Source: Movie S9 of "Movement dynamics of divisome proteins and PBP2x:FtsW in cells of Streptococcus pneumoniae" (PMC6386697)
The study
The authors tag cell division and peptidoglycan synthesis proteins in the ovoid bacterium Streptococcus pneumoniae (unencapsulated D39 background) and use TIRF microscopy of live cells to follow how each protein behaves during division.

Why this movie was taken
MapZ is a membrane protein that forms rings in dividing cells. Ordinary TIRF shows many labelled molecules at once, so here single molecules were imaged. Cells express MapZ with a HaloTag (iHT-MapZ), labelled with a limiting amount of the red dye ligand JF549. Red is the iHT-MapZ signal; blue is the bright-field image, in which cells appear dark with bright blue outlines. No drug treatment is mentioned. Single panel, one field with two groups of cells. The printed clock runs from 0 to 180 s, about 1 s per frame. Scale bar 1 µm.

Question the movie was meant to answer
How do individual MapZ molecules behave over time in these cells: where do they appear, do they change position, and how long does each stay visible?

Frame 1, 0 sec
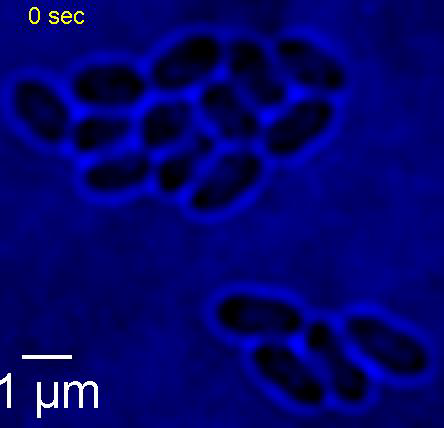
These pneumococci are ovoid bacteria that divide in successive parallel planes, building new peptidoglycan at midcell. In other work, MapZ has been shown to span the membrane, bind peptidoglycan through its outer domain and contact FtsZ through its inner one. Its rings mark the cell equator and then separate as midcell wall synthesis pushes the equators of the future daughters apart (PMC4931243). MapZ guides FtsZ there; it was first reported to arrive earlier (PMC4931243), while later work has FtsZ filaments moving out with it (PMC8563077). A ring seen in bulk cannot show whether its molecules stay anchored, slide or exchange. Sparse JF549 labelling of iHT-MapZ lets single molecules be followed: a wall-anchored molecule should hold its place, a synthesis-driven one should travel around the ring, and a free one should diffuse too fast to form a sharp spot. Holding still is not unique to the wall, because subunits in a treadmilling FtsZ filament are stationary too (PMC7840769). Disappearance could mean bleaching, unbinding or leaving the thin TIRF layer.

At 0 s, about a dozen cells pack against one another in one group and four in another. Most are smooth ovals, while a few are elongated or narrowed at the middle, probably at later division stages. No cell shows a distinct iHT-MapZ spot yet. That does not mean MapZ is absent, because unlabelled molecules are invisible, and labelled ones may be out of the TIRF layer, moving too fast to resolve or below the level at which the movie cuts off weak signal.

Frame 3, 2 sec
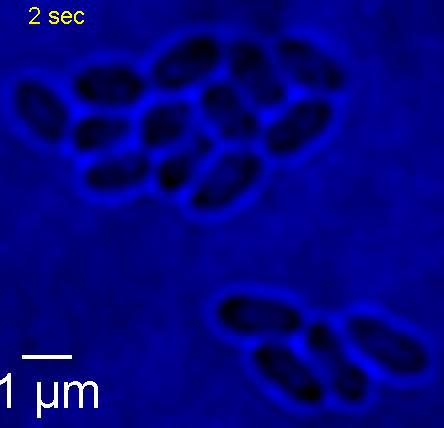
No iHT-MapZ molecule settles into a lasting, trackable position during these two seconds. A very faint spot shows at 1 s near the middle of one oval cell on the outer edge of the larger group, lying toward that cell's free long side, and it is gone by 2 s. If it is a real molecule, it was held still long enough to register in a single exposure. It may then have bleached, left the TIRF layer or resumed fast diffusion in the membrane, or simply dipped below the movie's cut-off for weak signal while staying bound. One dim frame cannot separate these, nor exclude noise, so it says nothing yet about whether MapZ is anchored at the equator.

The cells keep their shapes and contacts, as expected: pneumococci take tens of minutes to divide, so wall growth is negligible over seconds. Any displacement of a MapZ spot on this timescale would therefore have to come from the molecule itself rather than from the equator being carried along by growth.

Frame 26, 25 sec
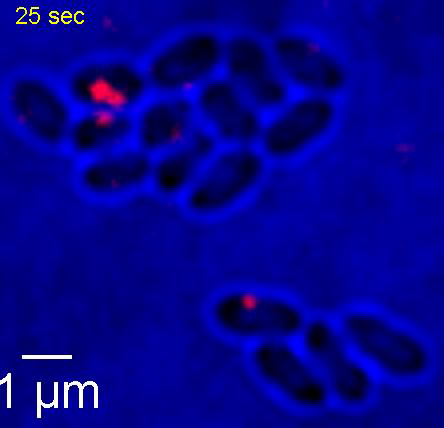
Some MapZ molecules now hold still for many seconds, as a wall-anchored protein should. In one oval cell on the outer edge of the larger group, an iHT-MapZ spot flickers from 3 s at the place of the 1 s spot, is clear by 5 s and keeps its place through 21 s. A weaker spot persists near the opposite long side from about 7 s. A third, close to midcell in the adjoining cell, shows at 8 s and steadily from 11 s. All three brighten together, so some of the rise may be weak signal clearing the movie's cut-off rather than molecules moving deeper into the TIRF layer.

Stillness is not absolute. In the outer cell, the first spot is dim and toward the free side at 24 s, and at 25 s a bright one lies about 0.2 µm inward of its old place, touching the second. In the smaller group, a spot shifts similarly between 14 and 17 s, then keeps its new place. Brief release and recapture could explain both, but so could one molecule bleaching as another appears. Another molecule there holds from 12 to 19 s. A bright spot crossing an inner cell at 21–23 s jumps more than 0.5 µm in one second, so it is probably a freely moving molecule. A spot just outside the outer cell's pole also holds from 4 to 9 s, which warns that stray dye can stick.

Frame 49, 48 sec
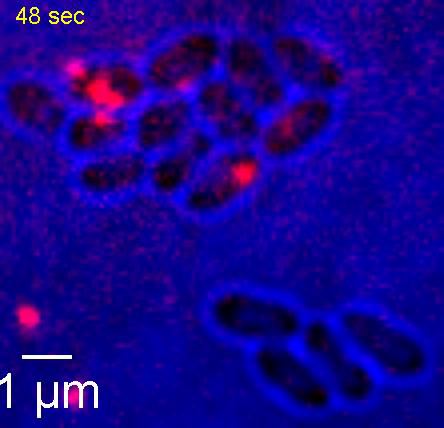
MapZ molecules at midcell keep holding their positions, so they are not being carried around the ring by wall synthesis. In the outer oval cell, the two touching iHT-MapZ spots stay at the same place across the cell's width from 25 to 48 s, and the adjoining cell's spot also stays put. In other work, pneumococcal PBP2x and FtsW move at about 20 nm/s (PMC12214887), which would carry a spot nearly 0.5 µm in this time. The earlier 0.2 µm shift has not continued, so it was not the start of steady movement. Attachment to peptidoglycan is the likely cause, though binding to a stationary FtsZ subunit would look alike.

Dimmer molecules are held too: one on the inner long side of the neighbouring larger cell throughout, one on the long side of an outermost cell until 46 s, and one in the small end cell until 40 s. The smaller group's molecule holds its site through 37 s and is gone at 38 s without visibly moving away, so bleaching or release fits.

Other visits are short. A bright spot in the neighbouring larger cell lasts from 26 to 29 s, and one elsewhere in the group at 47 s lies 0.4 µm closer to a pole at 48 s, probably a mobile molecule. Just outside the outer cell's pole, a spot shows at 30–34 s and again at 48 s, where one was held at 4–9 s, so stuck dye can also blink or return to a site.

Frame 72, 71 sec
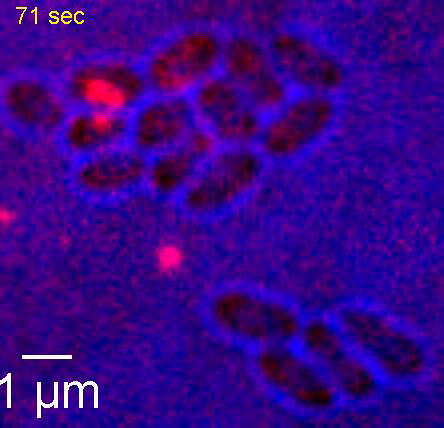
MapZ molecules near midcell stay bound for the better part of a minute, as expected of a protein held in place rather than carried around the ring. In the outer oval cell, the two touching iHT-MapZ spots keep their places and spacing through 71 s, 46 s after they came together; at the 20 nm/s of the PBP2x and FtsW synthases, they would have crossed about the cell's whole width. The adjoining cell's molecule has held its site since about 11 s. The fainter spot on the inner long side of the neighbouring larger cell also stays put throughout. Stays this long favour the wall as the anchor: single FtsZ subunits filmed in the same study also hold still, but for at most about 50 s.

Other visits remain brief. The near-pole spot is gone by 49 s, though another appears in the same half of that cell at 60–61 s, and a bright spot in an inner cell shows only at 52 s. Since the held molecules show that JF549 can last much longer, rapid bleaching alone is a less likely explanation; probably some of these molecules never bind stably, or are free dye. The spot just outside the outer cell's pole holds from 48 to 56 s and then goes, so dye that sticks remains a real alternative for visits of several seconds.

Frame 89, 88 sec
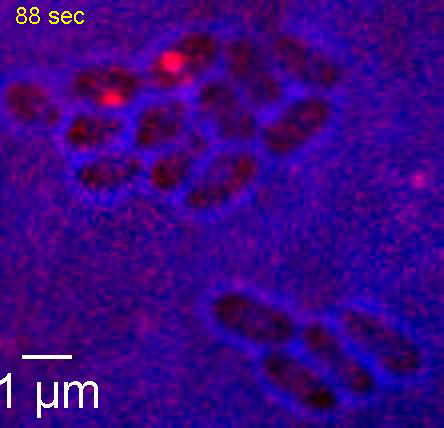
Two long-held MapZ molecules now end their visits at their binding sites, consistent with wall anchoring until bleaching or release. In the adjoining cell, the iHT-MapZ molecule seen since about 11 s remains through 79 s and is gone at 80 s. In the outer oval cell, the brighter of the paired spots is still strong at 83 s, weaker at 84 s and absent at 85 s, while its partner keeps its place through 88 s. The abrupt loss suggests single-step bleaching or release of one molecule; the survivor shows that the pair was two separate emitters.

A new iHT-MapZ signal in the neighbouring larger cell is less settled. Appearing at 76 s, it alternates between two places about 0.3–0.4 µm apart, mostly across the cell, then keeps mainly to one from 84 to 88 s. These reversals within 2–4 s are too abrupt for synthesis-driven travel; one molecule rebinding or two blinking molecules could explain them. The faint molecule on that cell's inner long side stays in place meanwhile, so it is a separate emitter. A spot in an inner cell shows only at 85 s.

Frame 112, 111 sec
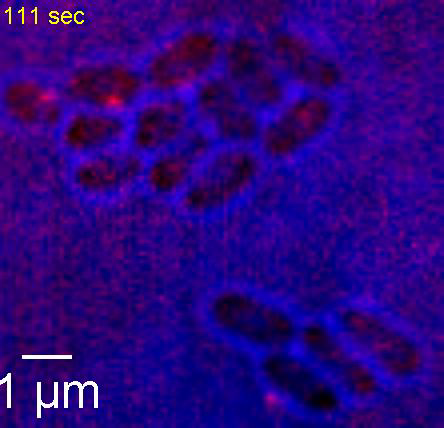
The longest-held MapZ molecule stays anchored near midcell. In the outer oval cell, the surviving iHT-MapZ spot keeps its place on the inner long side to within about 0.05 µm through 111 s, when it has dimmed. Synthase-like travel would have covered nearly 0.5 µm around the ring in this interval. If it is the molecule seen from about 7 s, it has been held for just over 100 s. The fainter molecule on the inner long side of the neighbouring larger cell also stays put throughout.

The bright molecule in that neighbouring cell behaves differently: it holds until 91 s, lies about 0.5 µm away toward a pole at 93 s, is back near its old place at 95–96 s and is gone at 97 s. If it is one molecule, release and diffusion before its loss fit better than directed movement.

A similarly unsettled signal arises in the small end cell: bright at 103 s, it hops between places 0.25–0.45 µm apart through 108 s, returning to the first twice, then shows near the opposite side at 110–111 s. If this is one molecule, it is probably diffusing between brief captures; separate molecules or free dye, seen again off the cells, fit too.

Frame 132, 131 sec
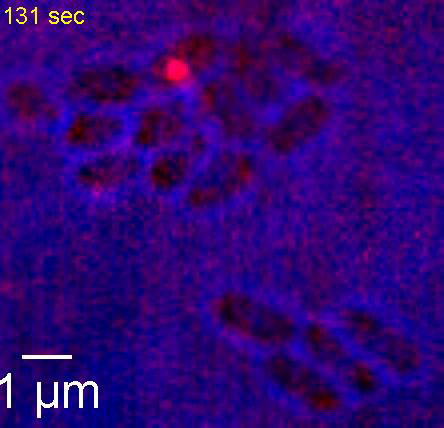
A MapZ molecule held for over 100 s has ended its stay without travelling. In the outer oval cell, the iHT-MapZ spot, dim at 111 s, is absent from 112 s and does not reappear at its site. Bleaching or release fits better than movement around the ring. A diffuse signal elsewhere in that cell at 119 s is probably a molecule moving during the exposure.

In the neighbouring larger cell, the weak spot on the inner long side keeps its place through 129 s, dimming and recovering from frame to frame. Since it has been at this site since about 22 s, one anchored molecule seen near the limit of detection explains it more simply than repeated rebinding. At 130–131 s, a much brighter spot appears about 0.3–0.4 µm away, probably a new arrival.

Brief visits continue: a spot on the opposite side of the small end cell at 112 s, two in an elongated inner-facing cell at 121 s, one at its pole contact, and one in the small end cell at 124 s are each gone within about 4 s. Several spots off the cells at 121 s keep free dye plausible for these.

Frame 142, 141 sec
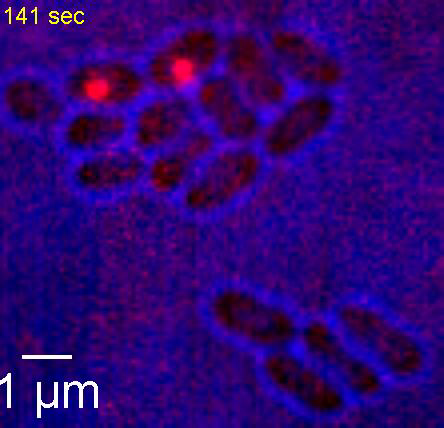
A MapZ molecule may have been caught in the act of reaching midcell. In the outer oval cell, which had no settled spot since 111 s, a diffuse signal shows near one pole at 135 s. A bright iHT-MapZ signal appears near the same pole at 138 s, lies about 0.4 µm closer to midcell at 139 s, and is still there at 141 s. If it is one molecule, that step is about twenty times faster than synthase-like travel and runs mainly along the cell, not around a ring, so diffusion followed by capture is the likely cause. One molecule bleaching as another appears would look the same, and a 2 s hold does not yet prove anchoring.

The bright molecule in the neighbouring larger cell stays bound throughout, drifting only about 0.1 µm. Its spot is broader at 133–134 s and compact by 139 s, so two overlapping emitters, one then lost, could explain the shift.

Other visits are brief: a bright spot in the adjoining cell shows only at 135 s. In the smaller group, a molecule in one half of the constricted cell shows at 133 s, fades at 134 s and is gone by 136 s, and a diffuse signal crosses part of another cell at 135 s.

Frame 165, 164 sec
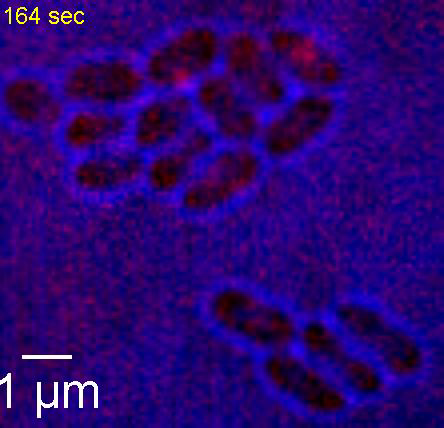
The MapZ molecule that reached the middle of the outer oval cell did become held, which strengthens the case for capture. Its iHT-MapZ spot stays within about 0.05 µm from 141 to 152 s, where synthase-like travel would have covered about 0.2 µm, and is absent at 153 s. That makes a stay of about 13 s, ended by bleaching or release without visible travel.

In the neighbouring larger cell, the bright molecule keeps its site through 157 s, about 27 s in all, and is gone at 158 s. The weak spot on the inner long side is then visible again, within about 0.05 µm of where it lay before the bright one came. It was probably a dimmer anchored molecule outshone in the meantime, though rebinding at a favoured site is not excluded.

Other visits are shorter: a spot at a pole contact holds from 142 to 147 s, one shows in the smaller group at 145 s, and others in the small end cell at 149 and 151 s. At 164 s, a diffuse signal in an outermost cell could be a molecule moving during the exposure. A bright streak off the cells at 145 s again points to free dye.

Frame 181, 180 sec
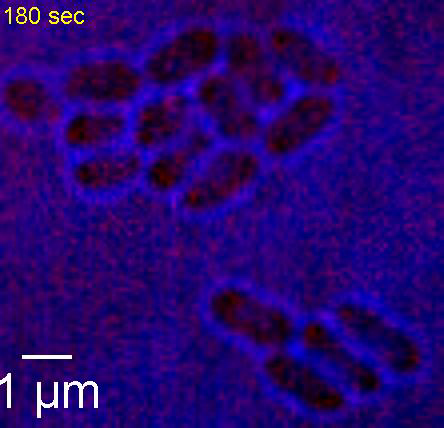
The last long-held MapZ molecule also ends its visit without travelling around the ring. In the neighbouring larger cell, the weak iHT-MapZ spot stays on the inner long side through 177 s, wavering by about 0.1 µm with no net advance, is fainter at 178 s and absent from 179 s. Synthase-like travel would have carried it roughly 0.3 µm in this interval alone. If it is the molecule visible there since about 22 s, it was held for some 155 s, the longest stay in the movie, and its abrupt loss suits bleaching or release of a single emitter.

Mobile or weakly bound molecules probably explain the shorter visits. In the outermost cell, the diffuse signal of 164 s is followed at 169 s by a faint spot about 0.4 µm toward one pole, gone at 170 s; two molecules would look the same. The small end cell's spot at 175 s fades by 177 s.

One spot off the cells stays put from about 168 to 176 s, so stuck dye can mimic brief anchoring. The long midcell stays remain the stronger evidence: MapZ binds at fixed sites for seconds to more than 100 s, with bleaching making these minimum times.

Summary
MapZ spans the pneumococcal membrane. In other work it binds peptidoglycan outside and FtsZ inside, marking future division sites. Here, sparse JF549 labelling showed individual iHT-MapZ molecules being held, mostly near midcell, and then disappearing. No lasting molecule was visible at 0–2 s, when the movie cuts off weak signal. From 3–11 s, spots settled in the outer oval cell and the adjoining cell of the larger group. The adjoining cell's molecule was held until 79 s. In the outer cell, one of the paired molecules vanished by 85 s, and its partner remained until 111 s. A faint molecule in the neighbouring larger cell kept one site from about 22 to 178 s. Later molecules were held in the outer cell from 139 to 152 s and in the neighbouring cell from 130 to 157 s. Holds of roughly 15–30 s also occurred in the small end cell, an outermost cell and the smaller group before 47 s. None travelled steadily around a ring. Other visits lasted only seconds, some with hops of 0.4–0.5 µm in a second, probably through diffusion, weak binding or free dye. Cells did not visibly progress through division, though some shifted slightly within their groups. By 180 s no distinct molecule remained.

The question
Partly answered. Long-lived MapZ molecules appear mainly near midcell and keep their places, with occasional shifts of 0.1–0.3 µm but no sustained advance. The clearest evidence is the outer oval cell at 25–83 s and 88–111 s, and the neighbouring larger cell at 130–157 s. Synthase-like movement at about 20 nm/s (PMC12214887) would have been obvious. Stillness alone cannot separate wall binding from binding to FtsZ, whose subunits are stationary while filaments treadmill (PMC7840769); the longest MapZ stays, beyond the roughly 50 s seen for single FtsZ subunits in the same study, favour the wall. Visible stays range from about 1 s to about 155 s, the longest assuming one molecule throughout. True binding times remain unknown, because bleaching, release and leaving the TIRF layer look alike, blinking can split a stay, and stuck dye off the cells held for up to 9 s. Few long stays were seen, and no equatorial marker confirms ring position.

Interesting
1. MapZ may reach midcell by diffusion and capture. In the outer oval cell, a spot near a pole at 138 s lay 0.4 µm closer to midcell at 139 s, then held until 152 s. The reverse, release into diffusion, may have occurred in the neighbouring larger cell at 92–97 s. Confidence is low to moderate, since two molecules would look the same. Millisecond tracking, with a mutant lacking peptidoglycan binding, would test this.

2. Some MapZ may stay anchored for minutes. The faint spot in the neighbouring larger cell held one site for about 155 s and then vanished abruptly. Confidence is moderate: a bright molecule hid it from 130 to 157 s, and successive molecules rebinding one site are possible. Single-molecule bleaching controls on fixed cells and site mapping against new-wall labels would help.

3. The longest stays, over 50 s, were confined to three neighbouring cells. Division stage could affect MapZ anchoring, but chance, uneven labelling or cell tilt may explain it; confidence is low. Comparing stay times across many cells staged with an FtsZ marker would test this.

